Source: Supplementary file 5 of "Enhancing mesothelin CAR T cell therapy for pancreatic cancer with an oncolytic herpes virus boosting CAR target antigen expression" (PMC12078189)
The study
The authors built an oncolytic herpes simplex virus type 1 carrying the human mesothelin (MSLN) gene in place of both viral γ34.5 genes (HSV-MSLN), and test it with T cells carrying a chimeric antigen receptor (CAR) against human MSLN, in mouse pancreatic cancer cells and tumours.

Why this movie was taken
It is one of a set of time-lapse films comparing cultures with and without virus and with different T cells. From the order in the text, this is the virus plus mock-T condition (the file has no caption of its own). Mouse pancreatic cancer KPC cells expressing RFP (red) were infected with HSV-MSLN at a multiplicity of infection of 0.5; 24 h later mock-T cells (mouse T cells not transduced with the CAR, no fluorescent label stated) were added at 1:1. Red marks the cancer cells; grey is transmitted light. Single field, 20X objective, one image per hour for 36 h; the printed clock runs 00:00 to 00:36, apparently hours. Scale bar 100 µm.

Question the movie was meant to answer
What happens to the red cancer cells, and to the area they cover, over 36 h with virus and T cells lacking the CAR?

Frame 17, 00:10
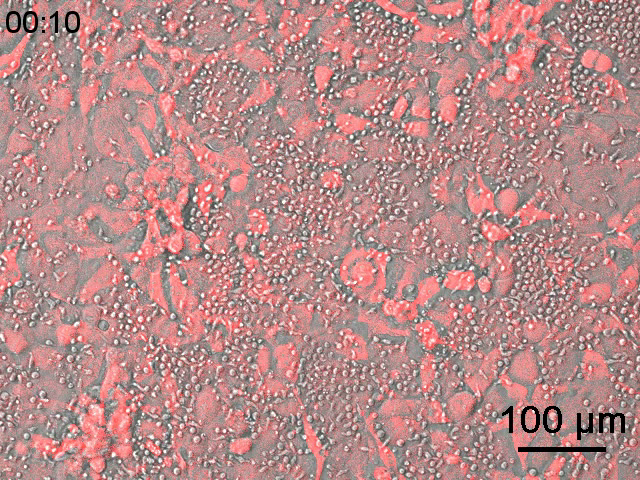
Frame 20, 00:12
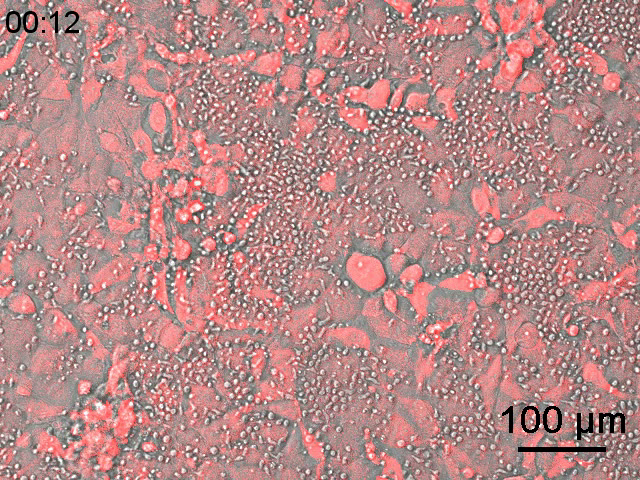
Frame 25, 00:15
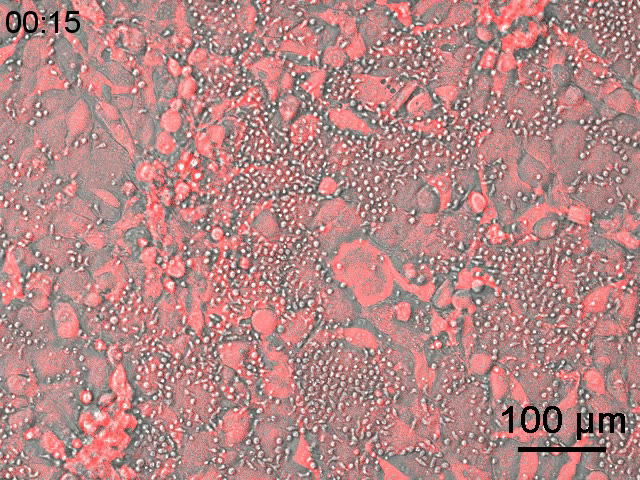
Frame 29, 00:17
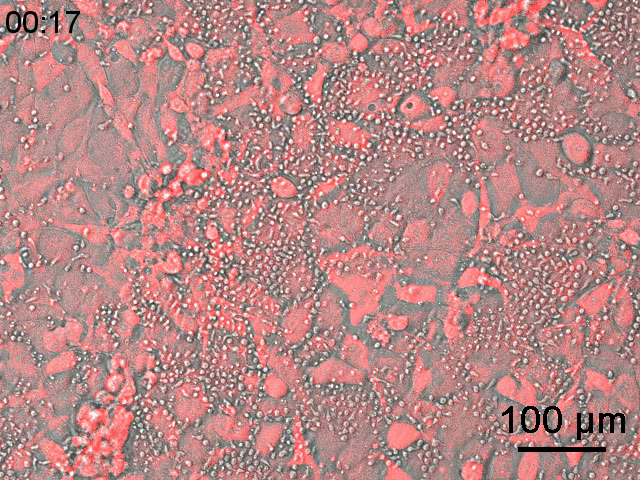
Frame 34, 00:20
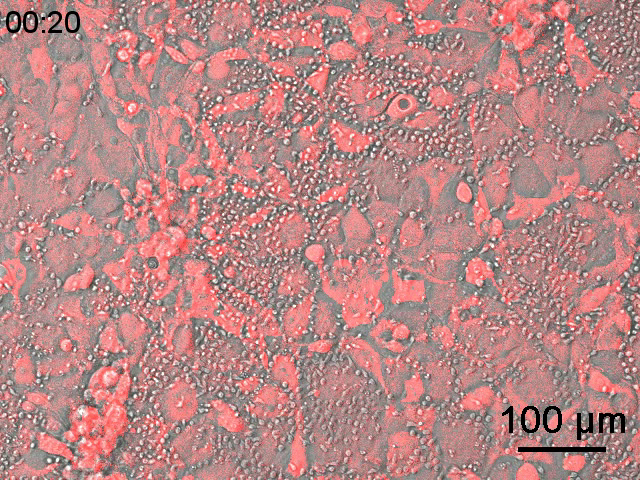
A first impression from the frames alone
T cells without a CAR fill the exact outline of individual flat cancer cells, possibly from underneath. Seen in frames: dozens of T cells pack inside sharp polygonal borders matching single flat, weakly labelled cells, most clearly at 00:20-00:24. In the patch below the centre they look lower in contrast than T cells elsewhere. The patch later loosens and leaves a flat cell behind. Established knowledge: lymphocytes can crawl beneath adherent stromal cells (pseudoemperipolesis). Inference: some KPC cells may be permissive for T cells moving below them, or display more adhesion or chemokine signals, perhaps because of infection. Contact this dense without clearance would show that crowding alone does not kill in this condition.

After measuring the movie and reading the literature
T cells crowd within flat cancer-cell borders
In one film, three patches of T cells without an engineered receptor stayed crowded within the rough outlines of flat cancer cells for hours; in one of the three the T cells looked softer, but the film cannot show whether they lay above or below the cancer cell.

Whether the T cells lie above or beneath the cancer cell cannot be decided from this film: it has one focal plane and no membrane label. What can be checked is the crowding, and it is there.

From about 8 h T-cell density is clumpier than random; at 0 and 4 h it is not. Dense and sparse areas then hold their places: maps 1 h apart correlate 0.84 and maps 16 h apart 0.49, bright clumps excluded. Detections hardly coincide from hour to hour beyond chance, so fixed debris is unlikely. All 3 named patches stay dense: right 11 of 11 hours, left 15 of 15, centre 6 of 7.

'Exact outline' is too strong. By eye the centre patch has a sharp border at 20-26 h. By count, the inside beats the surrounding ring in 7 of 7 hours, but beats 95% of random placements in only 2 of 7. T cells also line the grooves outside, and the polygon was chosen by eye.

A flat cell is probably present. A redder oval, poor in T cells, sits in the centre patch and looks like a nuclear region. When the T cells leave, a flat surface with the same weak red remains, and no death of that cell is seen. This is one patch.

The soft look is also real but narrow. The centre patch is in the lowest quarter for contrast in 21 of 21 hours from 7 to 27 h and then recovers; the right patch is only mildly lower and the left is not. T cells under endothelium lose their edge shadows in this way (PMC5810271). But the softness starts before the outline is tight, field contrast also changes, and a T cell lying low on a thin cell would look the same. I give 'above, in a basin' 50%, 'beneath' 35%, a gap 15%. Cell height as the cause is untested, and red level predicts density only weakly.

Infection does not seem to be needed: by eye, packing within flat-cell borders also occurs in the uninfected CAR-T film, although that crowded field is more even than random. With virus plus CAR-T the monolayer breaks up. There is no uninfected mock-T film.

The paper reports red area only; Fig. 3d prints this field, with the patch visible at 24 h and unremarked. The nearest known result is T cells moving beneath synovial fibroblasts (PMC4203966). What would be new is a carcinoma cell doing this, and confocal sections with both cell types labelled would settle it.

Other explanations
1. T cells beneath the flat cell (pseudoemperipolesis), about 35%, centre patch only. For: low contrast ending when the patch disperses; T cells around the nuclear oval; T cells under endothelium lose edge shadows in DIC (PMC5810271). Against: no z information; low contrast is already present at 7-12 h, before the outline is tight; T cells lying low on a thin cell would also look softer; field contrast falls around frames 30-34; left patch not low, right only mildly.

2. Gap in the monolayer, about 15%. For: patch less red than its ring (32 against 52 at frame 37). Against: the red oval, and the flat surface left afterwards.

3. Adhesion or chemokine display induced by infection, under 10%, untested: no infection reporter. Against: by eye, similar packing on uninfected cells, though those T cells carry a CAR.

4. Chance or fixed debris: rejected for the field-wide pattern; not excluded for the exact outline, since 5 of 7 hours did not pass the random-placement test at 5%.

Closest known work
Nearest, PMC4203966 (opened in part): CD4 and CD8 T cells and B cells move beneath rheumatoid fibroblast-like synoviocytes (pseudoemperipolesis), counted after washing; LPA increased it. Same: lymphocytes gathered at flat adherent cells. Differs: fibroblasts, human, position scored as beneath, no cancer or virus. Left as new: the pattern on a pancreatic cancer line, with crowding to the cell's outline and later dispersal, if the position is ever shown.

PMC5810271 (opened in part): T cells under endothelium lose DIC edge shadows and have a larger projected area; position proved by interference reflection. Supplies a possible reading of the low contrast.

PMC5503617 (opened in part): loss of LMP1-positive cells from a gastric cancer monolayer; not relevant.

PMC9489212 (abstract only): cell-in-cell formation by tumour cells under T-cell attack. PMC3824662 (abstract only): immune killer cells inside tumour cells. PMC8410835 (abstract only): several T-cell hits needed per cancer cell.

No paper found on T cells filling the outline of a pancreatic cancer cell; 10 searches of titles and abstracts only.

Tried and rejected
Low contrast as a mark of all three patches: clear in 1 of 3, mild in the right patch at 7-21 h, absent as a rule in the left. Outline as an extreme density step: passed in 2 of 7 hours. Bright clumps as the source of persistence: unchanged after masking. Red level as sole predictor of density: weak. Infection as a requirement: not supported by the uninfected film, judged by eye. Clumping in file 3: negative, more even than random, although its density maps persist (0.61 at 1 h). Tracking single T cells: not possible hourly.

